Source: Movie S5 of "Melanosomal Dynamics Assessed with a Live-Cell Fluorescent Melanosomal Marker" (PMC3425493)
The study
The authors build a fluorescent marker for melanosomes, the pigment organelles of melanocytes, by fusing GFP to the C-terminus of the melanosomal membrane protein OA1. They use it to follow melanosomes in live primary human epidermal melanocytes and in co-cultures of these cells with human keratinocytes.

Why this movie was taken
It is a zoomed-out view of a live co-culture. Primary human keratinocytes were seeded 16–24 h before melanocytes carrying OA1-GFP (delivered by lentivirus) were added; imaging of such co-cultures began about 3 h later, at 37°C and 5% CO2. Left: phase contrast, showing all cells. Right: fluorescence of the same field; OA1-GFP is expressed only in transduced melanocytes, and keratinocytes carry no marker. No UV or other stimulus is described for these co-cultures. Widefield images were taken every 10 min in 4 z-planes spanning 20 µm, one focal plane was chosen, and the series was registered to reduce drift. No clock is printed. Scale bar 20 µm, bottom right.

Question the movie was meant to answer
How do the melanocytes and the keratinocytes each behave over time when cultured together, and how do they interact?

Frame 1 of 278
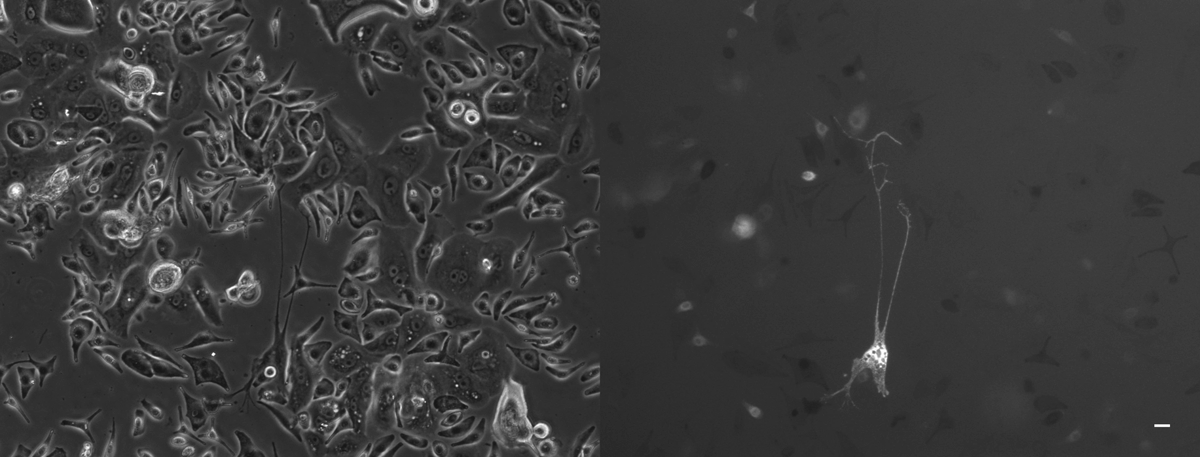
This co-culture rebuilds part of the epidermal pigment unit, in which a melanocyte makes melanin in melanosomes, moves them along microtubules and actin into its dendrites, and passes pigment to surrounding keratinocytes. OA1 sits in the melanosome membrane, so OA1-GFP outlines a transduced melanocyte through its organelles, although some signal also comes from late endosomes and lysosomes, where OA1 is found in pigmented cells [PMC3828590]. With no stimulus described, the roughly 46-hour series tests how each cell type moves, changes shape and makes contact on its own.

One melanocyte is already strongly polarised. Its OA1-GFP is densest in the soma, around round unlabelled spaces that are probably vacuoles, and extends through two thin dendrites, about 260 and 175 µm long. These cross a cell-free gap and branch among keratinocytes, while shorter processes leave the opposite side of the soma. Contact looks likely, but one frame cannot show transfer.

The keratinocytes are subconfluent and mixed: small, compact cells lie beside broad, flat ones with prominent nucleoli, the latter probably more differentiated. Rounded, refractile cells could be dividing, loosely attached or dying. Slender, three-armed cells without clear GFP may be untransduced melanocytes, and faint glows elsewhere could be weak expression or autofluorescence.

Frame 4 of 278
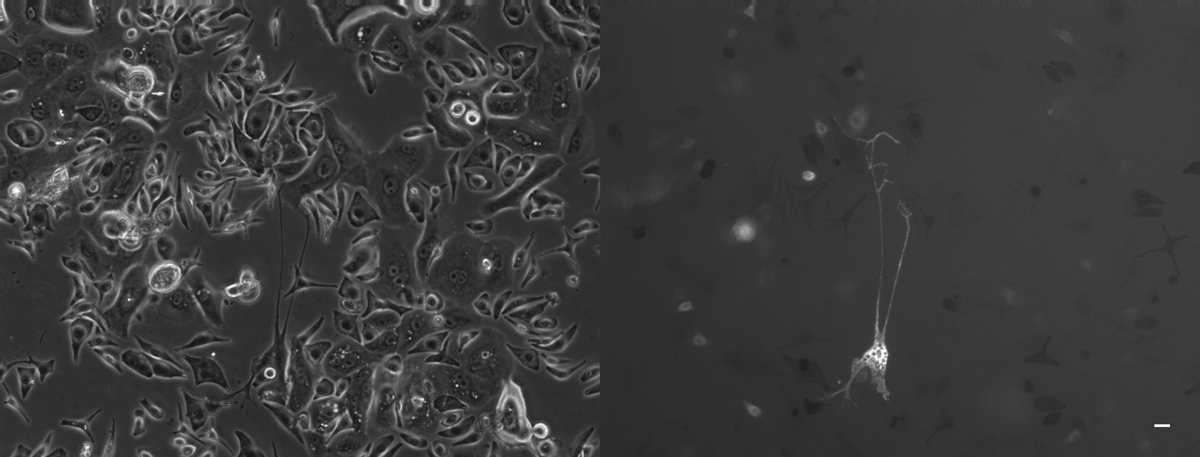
Over this half hour the OA1-GFP melanocyte holds its shape. Both long dendrites keep their length, course and branch points among the keratinocytes, and the soma stays where it was, with only slight remodelling of the short processes on its opposite side. Such stability suggests dendrites braced by microtubules and anchored by adhesion at their tips, though neither is labelled here. Melanosomes could still be shuttling inside: in other melanocytes they move within seconds to minutes, so ten-minute sampling at this magnification would miss it.

The keratinocytes are a little more restless. Some spindle-shaped and compact cells shift and change outline by a fraction of a cell length, probably through actin-driven protrusion, but their groups and the gap remain.

The slender, multi-armed cells stay in place and look darker than the fluorescence background. Melanin absorption would fit untransduced melanocytes, but displacement of faintly fluorescent medium could also do this. No pigment transfer is visible.

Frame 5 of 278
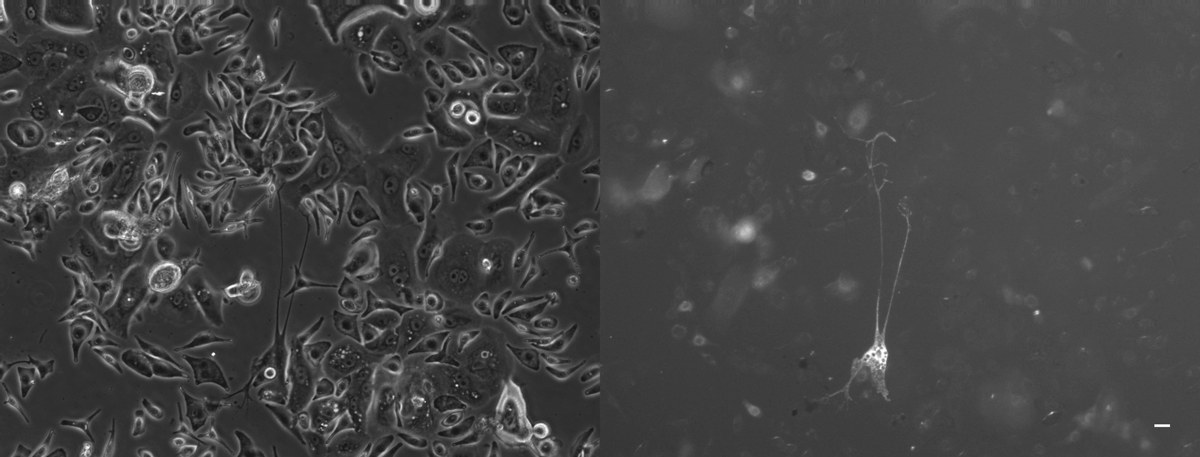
The melanocyte and the keratinocytes change little in these ten minutes. The OA1-GFP melanocyte keeps both long dendrites, their branch points and the unlabelled spaces in its soma, and the keratinocyte groups keep their arrangement, with only slight shifts in shape, such as in the rounded cells clustered at the edge of the gap.

Many other cells seem to gain faint nuclear-sparing glows and bright specks at their edges, but background fluorescence rises with them across the whole field while phase contrast barely changes. New expression or pigment transfer could not plausibly reach so many separate cells together in one interval. A change in illumination, stray light or focal plane, revealing autofluorescence and scattering, is more likely, so these specks should not be counted as transferred melanosomes.

One correction: the dark silhouettes of the slender, multi-armed cells have largely vanished, although the cells remain. Melanin would not disappear this fast, so that darkness is weak evidence of pigment; their dendritic shape still suggests untransduced melanocytes.

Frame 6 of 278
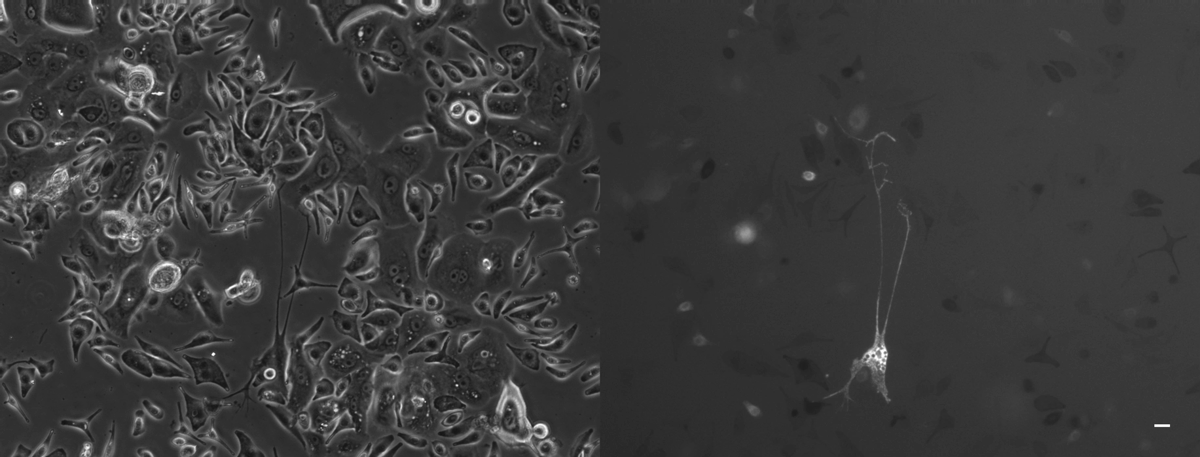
Neither cell type makes a visible move in these ten minutes. The OA1-GFP melanocyte keeps its soma, both long dendrites and their branched ends among the keratinocytes, and the keratinocyte groups and the gap are essentially unchanged in phase contrast.

The glows and edge specks that spread across so many cells at the last time point have mostly gone, along with the raised background. This quick reversal supports an illumination or stray-light effect rather than OA1-GFP expression or melanosome transfer.

A few cells stay bright through both conditions: a small oval cell with a ring of signal, a rounded cell, and a weak nuclear-sparing cell near the dendrite ends. Their signal is therefore more likely intrinsic, either low OA1-GFP expression or autofluorescence.

The dark silhouettes are also back, and they include compact and broader cells as well as multi-armed ones. Cells displacing faintly fluorescent medium probably explain this better than melanin, so darkness does not identify melanocytes here.

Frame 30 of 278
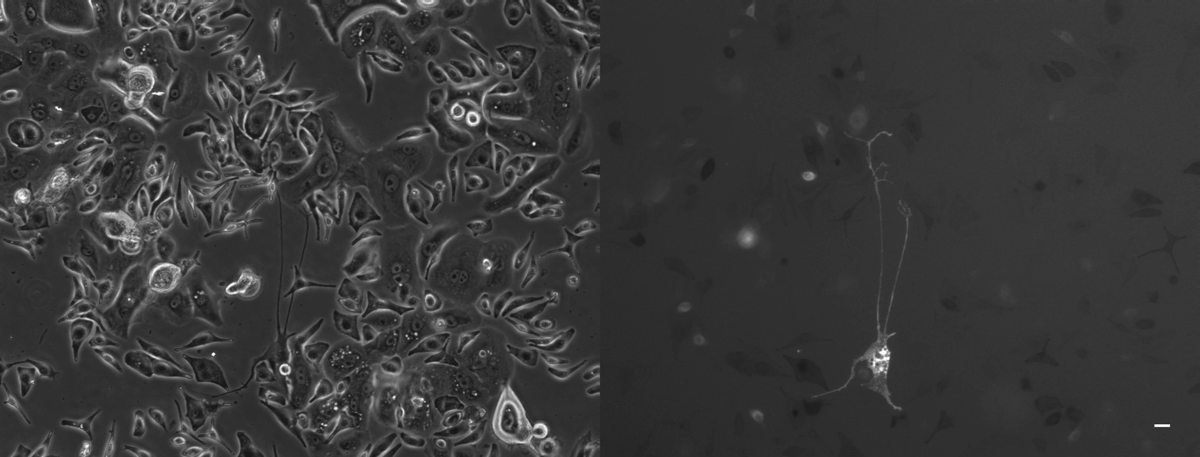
Over these four hours the melanocyte remodels its soma and short processes while keeping its long dendrites. The broad, ragged edge opposite the dendrites draws into smoother, tapered processes, and a small spike emerges near the dendrite base. Local actin protrusion and retraction would explain this. In the soma the round unlabelled spaces become fewer but persist, with OA1-GFP in bright patches between them; cell height or focus could contribute.

A slender cell touching the shorter dendrite's tip rounds into a refractile, blebbing sphere by about 70 minutes and re-spreads by the end. Temporary loss of adhesion with cortical contraction would explain this. Its dark lobe over the neighbouring broad keratinocyte withdraws during rounding and starts to return afterwards. The dendrite's arbor holds its place throughout, so its anchorage does not depend on that cell staying spread.

A small bright particle beside the lateral process drifts about 65 µm away over the substrate and past neighbouring cells. It may be a shed OA1-GFP-bearing fragment, but fluorescent debris is possible, and it does not visibly enter a keratinocyte. A refractile body moves about 17 µm to overlie the soma. The other keratinocytes shift locally and the gap persists.

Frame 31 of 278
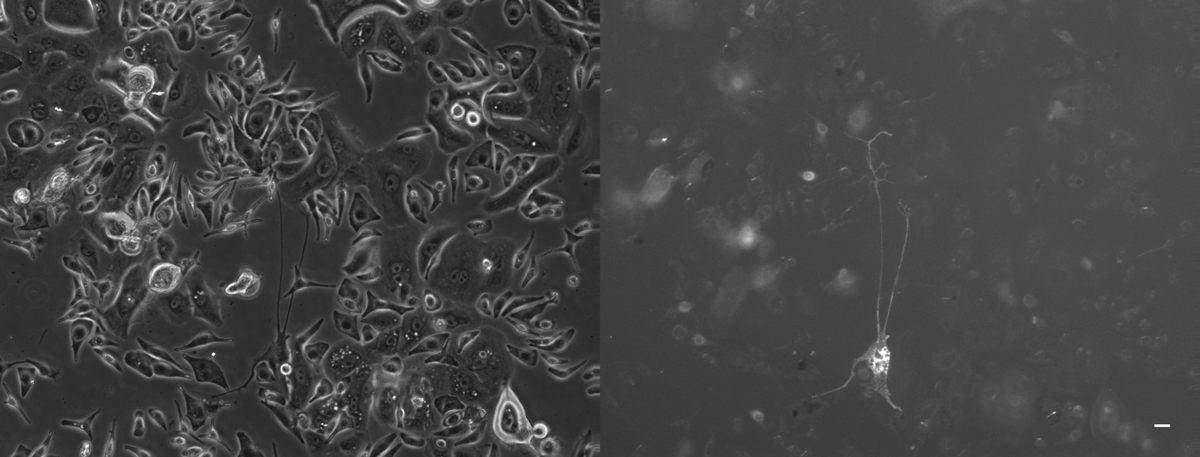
Neither cell type visibly moves or changes shape in these ten minutes. The OA1-GFP melanocyte keeps both long dendrites, their branched ends among the keratinocytes and its tapered short processes, while the keratinocyte groups and the gap hold their arrangement in phase contrast. The refractile body still overlies the soma.

Faint nuclear-sparing glows and bright edge specks again appear in many separate cells at once as the background rises, just as they did briefly at frame 5. Keratinocytes carry no marker, and neither new expression nor melanosome uptake could plausibly spread so widely in one interval, so intermittent stray or altered illumination, showing autofluorescence and scattering, remains the best reading. The aligned specks along thin cell edges are therefore not evidence of transfer.

The bright patches in the melanocyte soma stay in place despite this change, which supports a real accumulation of OA1-GFP membranes there, probably clustered melanosomes with some other labelled endolysosomal compartments.

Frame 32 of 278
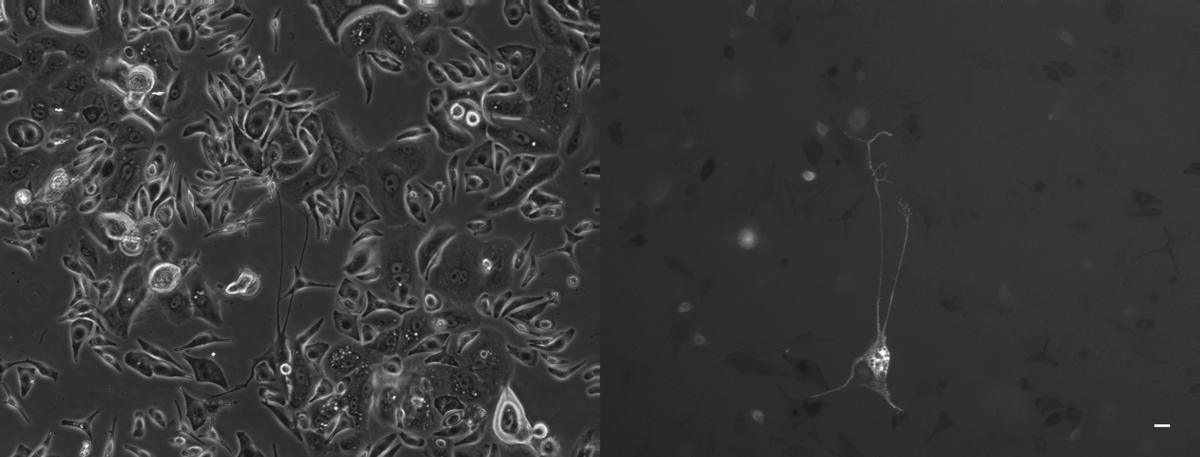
Neither the melanocyte nor the keratinocytes make a clear move in these ten minutes. The OA1-GFP melanocyte keeps both long dendrites, their branched ends among the keratinocytes and its tapered short processes. The bright membrane patches in its soma also persist, so this clustering has now held through both imaging conditions. Individual melanosomes could still be moving within the patches or along the dendrites without being resolved here.

The widespread glows and edge specks fade together as the background falls, while phase contrast stays the same. Cells would not lose transferred melanosomes in such synchrony, so this second reversal again points to illumination or stray light.

The small oval cell, the rounded cell and the nuclear-sparing cell near the dendrite ends remain bright, as does a small tapered cell nearby. Their signal is probably intrinsic, but weak OA1-GFP cannot be told from autofluorescence, and none of them is evidence of pigment transfer.

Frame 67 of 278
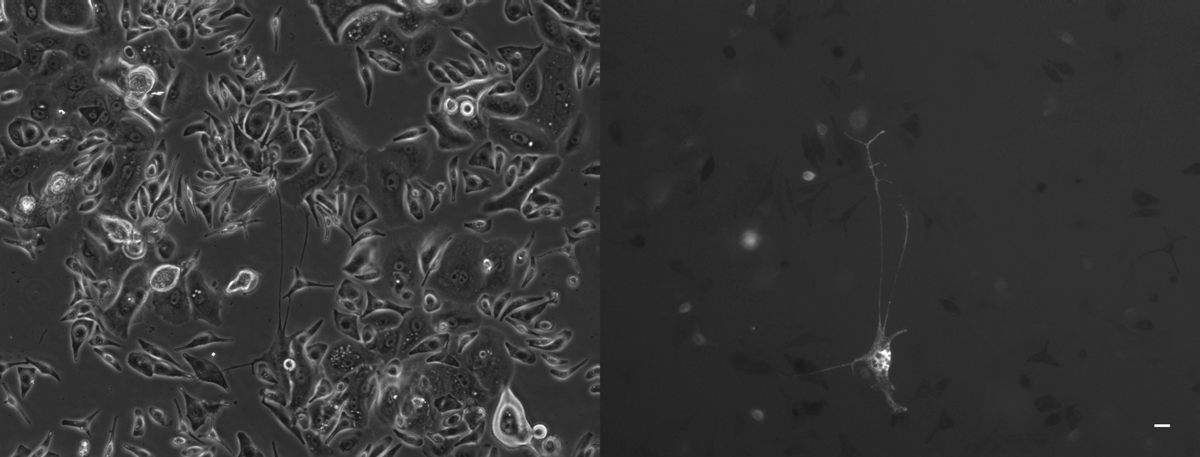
A cell among the broad keratinocytes, probably a keratinocyte itself, most likely enters mitosis over these six hours. It retracts from a flat shape, is a refractile sphere by about 80 minutes and pinches into two lobes little more than an hour later. Loosened adhesion and cortical actomyosin tension would drive the rounding, and a contractile ring the pinching. The indentation then becomes one-sided and shallows as the cell spreads in one piece, so failed cytokinesis is a serious possibility. By contrast, the paired refractile bodies nearby stay round throughout, so they are probably detached or dying.

The OA1-GFP melanocyte does not divide or migrate but keeps remodelling its processes. Its lateral process straightens and swings toward a neighbouring dark cell, a spike extends near the dendrite base, and the longer dendrite's hooked tip becomes an open fork. The shorter dendrite's arbor thins and its OA1-GFP dims. A few puncta now lie apart from the dendrites, one beyond the shorter dendrite's tip and one off a fading side branch of the longer one. They could be shed melanosomes or the contents of twigs too thin to see, so transfer is possible but not shown. The drifting bright particle comes to rest on the cell-free substrate, about 140 µm from its start.

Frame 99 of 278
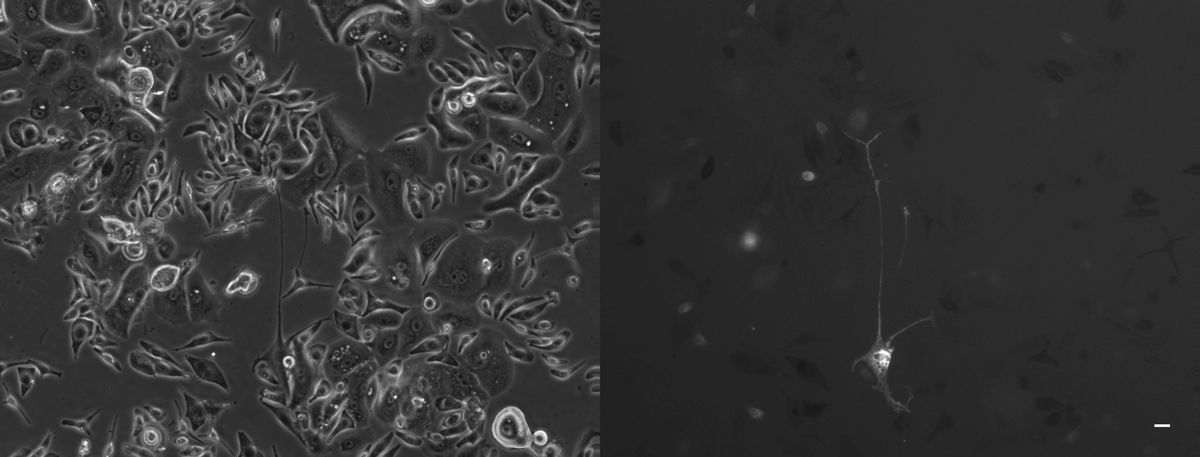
The OA1-GFP melanocyte reorganises its contacts over these five hours. Its lateral process snaps back to a short hook within 30 minutes, while the spike near the dendrite base grows steadily to more than twice its length, gaining a bent tip. Fast retraction and slow extension would fit failed adhesion with actomyosin contraction on one side, and actin-driven protrusion on the other.

The shorter dendrite's proximal stretch empties of OA1-GFP within about two hours, and its stub at the soma disappears. It is not clearly severed: a faint labelled thread continues from the distal part's tapered end and converges on the longer dendrite near its base. The stretch has therefore probably thinned and zippered onto its sister; in cultured olfactory axons zippering reflects shaft adhesion competing with tension [PMC5478281]. At the tip, the fine twigs condense into a clump, leaving faint, isolated puncta at their former ends beside the broad keratinocyte. These are candidates for shed melanosomes, but no uptake is resolved. A dark granular patch over that keratinocyte also widens; its scalloped edge suggests the slender neighbour's lamella, though received pigment is possible.

A bright punctum ends about 40 µm beyond the opposite process, without a visible link. The presumed mitotic cell flattens as one broad cell with one nuclear region, favouring failed cytokinesis.

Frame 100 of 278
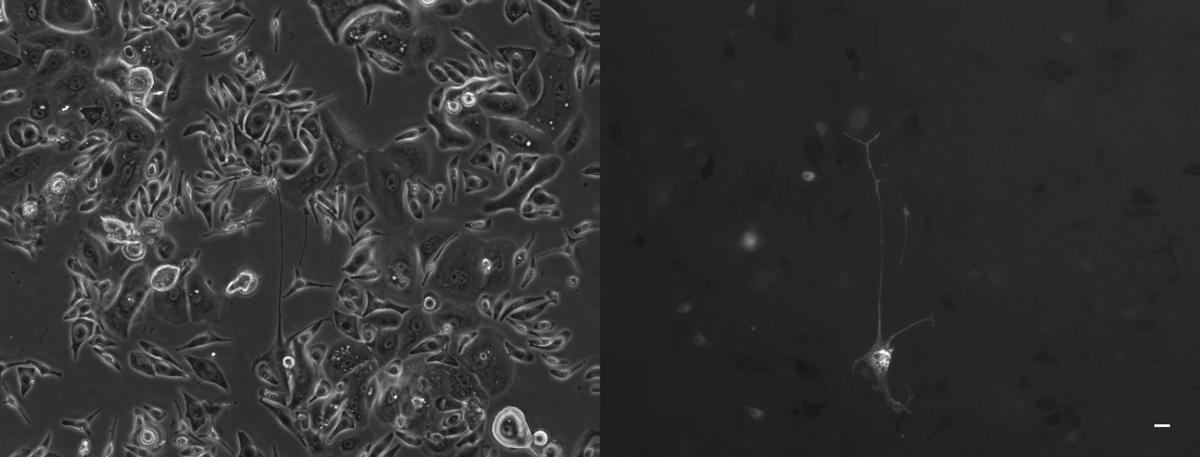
Neither cell type makes a clear move in these ten minutes. The OA1-GFP melanocyte keeps its long forked dendrite, the extended spike near the dendrite base and the bright membrane patches in its soma, and the keratinocyte groups and the gap are unchanged in phase contrast.

The distal part of the shorter dendrite also holds its position, with a small OA1-GFP clump at its distal end and a tapered end pointing toward the longer dendrite's base. It neither shortens nor breaks up, as expected if it is anchored at its tip and still held at the other end by a thread too faint to follow in a single frame.

The lone bright punctum beyond the opposite process shifts about 7 µm back toward that process. Movement toward the melanocyte suits cargo on a very thin, unlabelled extension better than a particle already taken up by a neighbour, though one step does not settle this.

The slight dimming of the dendrites follows a lower background across the field, so it does not indicate melanosomes leaving them.

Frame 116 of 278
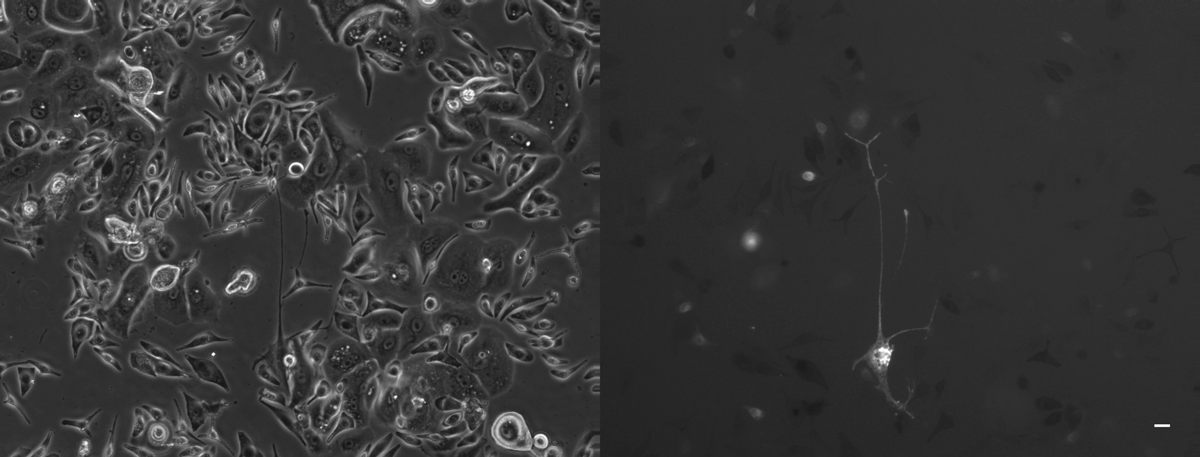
The OA1-GFP melanocyte is now probing from its process tips while keeping its main axis. The spike near the long dendrite's base stops lengthening much and instead sends a thin branch from its bent tip, which reaches the edge of a compact unlabelled cell, probably a keratinocyte, within about an hour. The process opposite the dendrites opens into longer, thinner branches. Local actin-driven filopodia probably start these twigs, with microtubules later stabilising some.

The lone punctum beyond the opposite process travels the remaining distance back and rejoins the process within about half an hour, so it was probably carried on a thin extension of the melanocyte rather than given to another cell. Another punctum sits just beyond that process at the end. The long dendrite and its fork hold, as does the shorter dendrite's distal part, whose clump becomes slimmer; its thread to the longer dendrite is barely detectable. No labelled material is seen entering keratinocytes.

Beside the long dendrite's distal part, a flat cell contracts and is a refractile sphere after about an hour, then stays round without pinching. It is probably a keratinocyte rounding for mitosis, but transient detachment or early death are alternatives; re-spreading as two daughters would decide. The other keratinocytes shift only locally, leaving the gap open.

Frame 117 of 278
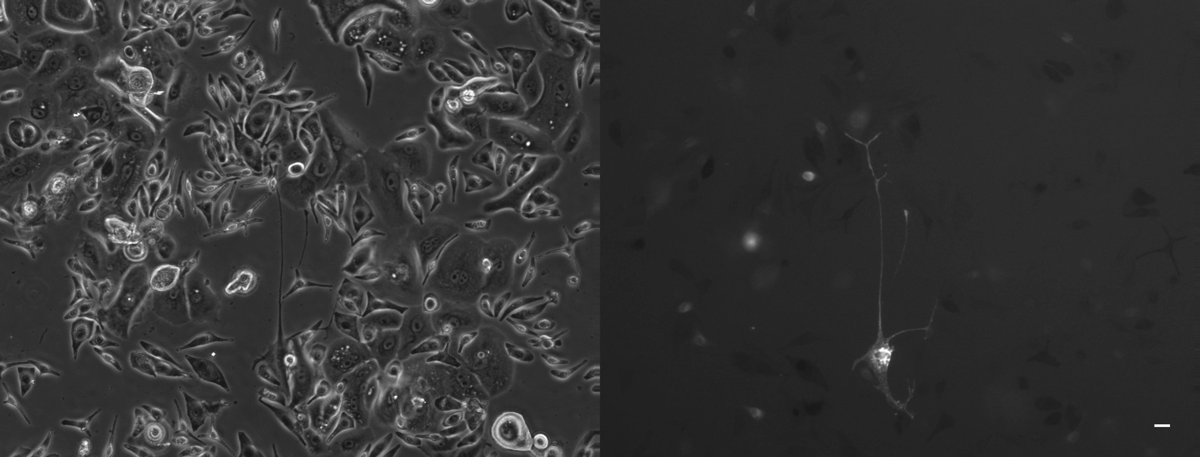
Neither cell type makes a clear move in these ten minutes. The OA1-GFP melanocyte keeps its soma, its long forked dendrite and the spike near the dendrite's base, with its fine twig still touching the compact unlabelled cell. The bright soma patches shift slightly in outline, which could be clustered melanosomes jostling or a small focus change. The dendrites look a little dimmer only as the background falls, so this is not evidence of melanosomes leaving them.

The shorter dendrite's distal part keeps its clump and tapered end, so it is still anchored and has not been visibly engulfed. The small punctum just beyond the opposite process also stays in place, at the edge of a neighbouring unlabelled cell.

The rounded cell beside the long dendrite's distal part has now been a refractile sphere for a little under two hours without pinching and only just begins to widen. That is compatible with a mitosis still to finish, with transient rounding or with detachment.

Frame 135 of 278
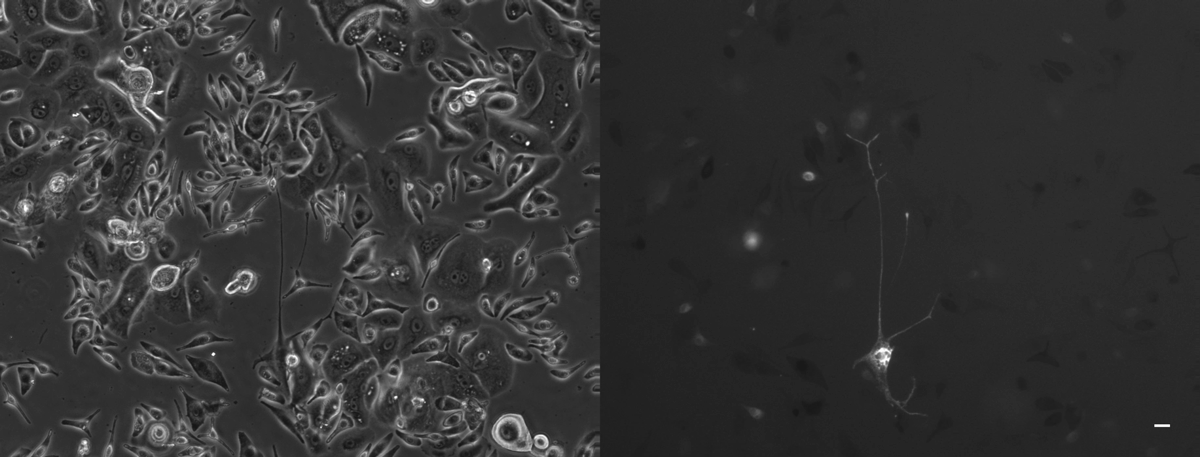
The cell that rounded beside the long dendrite's distal part re-adheres: it elongates within the first half hour, loses most of its refractility over the next hour and stays flattened among its neighbours, close to its former outline. Arrest, detachment or early death are therefore unlikely. Mitosis remains possible, but crowding hides whether there are two daughters and only one cell body is evident, so transient rounding or a failed division would also fit. Next to the paired refractile bodies, a broad cell, probably a keratinocyte, gradually draws in to a thicker, bright-edged oval. Cortical contraction and weakening adhesion would explain this, but its fate is open.

The OA1-GFP melanocyte prunes and straightens its processes. The bent spike becomes nearly straight up to its angled tip, which stays at the compact unlabelled cell, suggesting tension against that attachment. The opposite process loses fine twigs, leaving fewer, clearer branches. The forked dendrite and bright soma patches persist. The shorter dendrite's distal clump becomes compact, perhaps from membrane gathering there. The faint thread from its other end now meets the longer dendrite farther from the soma, as zippering of the two shafts would produce. No uptake by keratinocytes is visible.

